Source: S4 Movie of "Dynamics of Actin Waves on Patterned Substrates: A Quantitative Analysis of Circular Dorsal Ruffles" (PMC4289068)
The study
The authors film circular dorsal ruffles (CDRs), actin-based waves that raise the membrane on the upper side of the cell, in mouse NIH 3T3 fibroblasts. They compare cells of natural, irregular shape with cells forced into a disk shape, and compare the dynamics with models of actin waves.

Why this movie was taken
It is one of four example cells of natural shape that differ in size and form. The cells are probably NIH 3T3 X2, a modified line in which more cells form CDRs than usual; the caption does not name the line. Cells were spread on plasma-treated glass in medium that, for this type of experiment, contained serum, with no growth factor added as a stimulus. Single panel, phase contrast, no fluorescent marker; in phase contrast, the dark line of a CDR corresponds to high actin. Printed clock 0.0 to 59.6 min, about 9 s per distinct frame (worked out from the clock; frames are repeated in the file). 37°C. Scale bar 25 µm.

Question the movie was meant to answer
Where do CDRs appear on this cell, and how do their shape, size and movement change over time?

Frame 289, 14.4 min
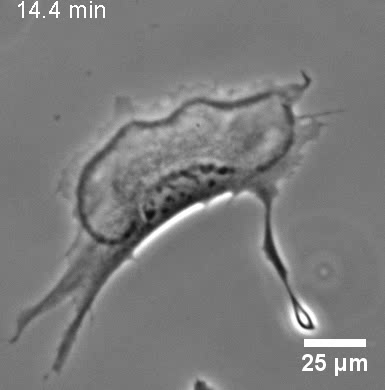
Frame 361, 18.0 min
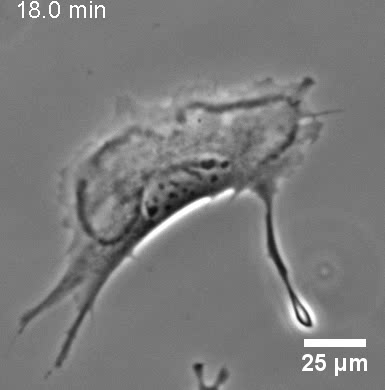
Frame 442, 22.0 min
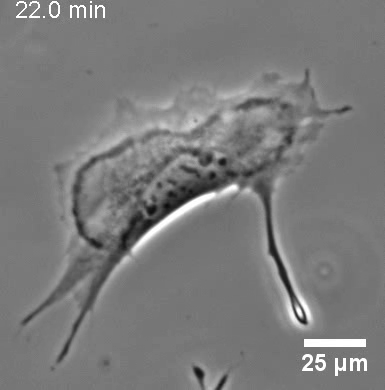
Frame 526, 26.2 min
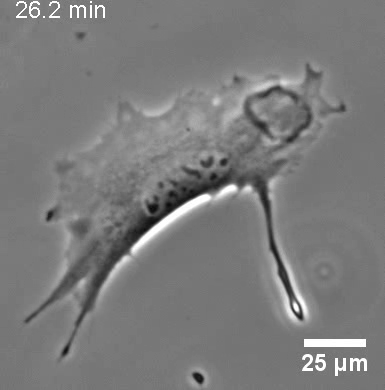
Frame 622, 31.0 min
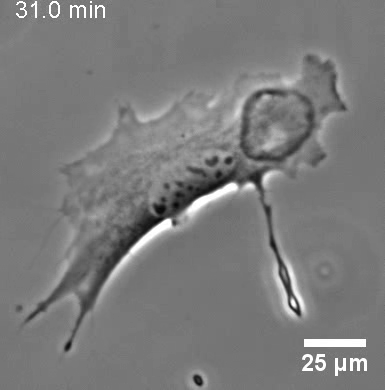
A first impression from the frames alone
A persistent speck acts as a natural flow tracer: inward transport stalls inside the mature ring, runs while the lamella is vacated, and stops after the wave re-engulfs it. Seen: one speck can be followed through the close-ups and is not mentioned in the notes. It makes no net inward progress while enclosed by the stalled ring (about 15 to 22 min). After the ring withdraws, it moves roughly 19 µm toward the tail half of the nucleus from 22 to 39 min, near 1 µm/min. After the second wave overtakes it at about 39-41 min it stops and drifts slightly back. Distances are rough readings from the contact sheets. Inference: inward cortical flow is suppressed behind the front and restored when the cortex leaves that state, which would give a mechanical readout of two cortical states in an unlabelled cell. Established: these ruffle interiors are reported to be depleted of cortical actin and stress fibres. Against: the speck moved slowly inward (very roughly 0.7 µm/min) inside the ring from 5 to 15 min, so expansion alone does not stop it, and the second stop lies next to the nucleus, where flow may end anyway.

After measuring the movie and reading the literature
A drifting speck and passing actin waves
One tiny dark speck on one fibroblast can be followed for about 49 minutes, and it moves inward both inside and outside the wave ring, so it does not show that the ring switches inward flow off.

The finding asks whether a speck on an unlabelled fibroblast shows that cortical flow is shut down inside a circular dorsal ruffle and restored outside it. The tests that the idea most needs, many surface beads and labelled actin, cannot be run on this movie, and the one usable comparison movie does not support it.

The speck is real: one compact dark spot, followed for about 49 min, keeping its identity as two fronts pass over it. The first reader's middle section holds up. It makes no inward progress from 15 to 22 min and travels about 19 µm from 22 to 39 min. The ring edge retreats past it at 20.8-21.2 min, and inward motion begins within about a minute.

The rest of the track does not obey the rule; only one of three crossings fits lastingly. In open lamella before the first wave, the speck drifts slightly outward. Inward motion begins when it is first enclosed, at 0.57±0.14 µm/min. After the second wave it pauses and drifts back for four minutes, as reported, but then runs at 1.5 µm/min while still enclosed. Pooled inward speed does not differ detectably between enclosed and open periods (0.31 versus 0.53 µm/min, p=0.38), and total speed is equal. With one speck this test is weak.

Part of the motion belongs to the cell: the outward run at 14.4-18 min vanishes relative to the nucleus. Lamella texture does turn from weakly outward to weakly inward after release, the best remaining support for the original idea. It is about three times slower than the speck, was not corrected for nuclear drift, and could not be measured in the second enclosure. The speck is therefore not shown to be a passive tracer; it could be surface debris, a cortical aggregate or an organelle.

In the spiral-wave movie, a similar speck in open lamella barely moves, about 0.1 µm/min, although the wave edge comes up to it repeatedly. Four other movies held no suitable speck by eye.

Seven-segment fitting places velocity changes near all three crossings, but three of six changes have no crossing, and fits with fewer segments lose the match. No chance test was run, and the dark front disturbs localisation. I treat this only as a lead.

The source paper reports stalled fronts and actin depletion, and no tracers in the text read or in Fig. 1D. Rearward carriage of objects on fibroblasts is known, as is cortical actin loss inside these ruffles. The observation is partly right, the two-state flow reading unsupported, and the interest low.

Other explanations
1. Two-state cortex (first reader: flow off inside, on outside). For: inward motion starts within about 1 min of release near 21 min; texture turns from weakly outward (-0.07 to -0.23 µm/min in y) inside to inward (+0.16 to +0.28) outside, though no nuclear correction was made and the nucleus also drifts outward at 14-22 min. Against: inward motion begins at first enclosure; no inward flow in open lamella before the first wave in the laboratory frame; 1-1.5 µm/min while enclosed at 45-49 min; near-static S7 speck in open lamella. About 0.1.
2. Front passage resets transport. For: in the 7- and 8-segment fits, breaks lie near 3 of 3 crossings. Against: 3 of 6 breaks in the 7-segment fit have no crossing; with 2 to 4 segments no more than one crossing is matched, and with 6 segments the breaks nearest the second and third crossings are about 1 and 2 min off; no chance test was run; the dark front disturbs localisation; signs differ. About 0.1.
3. Organelle moved by motors. For: faster than texture; reverses. Against: no fast bursts seen. About 0.2, overlapping with the best explanation.
4. Tracking error, dust or several particles. Rejected before 49 min: one continuous spot.
5. Stage drift alone. Rejected as sole cause: speck and nucleus move in different directions at 22-35 min. Stage drift itself could not be measured, as no fixed object on the glass was tracked.

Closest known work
PMC5299216 (opened): beads bound to the lamellipodium of Swiss 3T3 fibroblasts are carried rearward; its introduction states that surface objects travel toward the nucleus at actin speed and that flow slows in the lamella. Same: rearward transport of a small object on a fibroblast. Differs: added beads, no CDR in the passages read.
PMC5481797 (opened): CDR interiors lose stress fibres and cortical actin, and pinned CDRs go with vast stress-fibre depletion. Same: a mechanically different interior. Differs: no tracer flow in the passages read.
PMC4289068 (source, opened): stalling and actin depletion, no tracer.
PMC7616836 (stalled-wave model) and PMC2851664 (Dictyostelium waves): not opened, abstract openings only.
Left as new: only a 49-min track of one unidentified particle through three front crossings. The search covered openly licensed PubMed Central titles and abstracts only.

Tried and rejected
Annulus flow around the speck with a wide band-pass gave values uncorrelated with the speck (r -0.20 and 0.09) and was probably contaminated by front and halo; replaced by a finer band-pass with fronts excluded, which recovered two synthetic whole-pixel shifts (sub-pixel accuracy not tested, although the flows reported are sub-pixel). That measure had 0-1 usable patches in the second enclosure, so the key comparison there is missing. Automatic track after frame ~985 discarded. S6: a LifeAct patch in the lower depleted region moved no more than about 1 µm in 12.5 min while a spot by the nucleus moved about 4 µm (the script then stopped with an error); patch identity unknown and no open-phase comparison, so not used as support. S7 track before about -8.6 min and after about 12 min follows the ruffle, not the speck, and was discarded. A chance test of break times against crossings was not run.

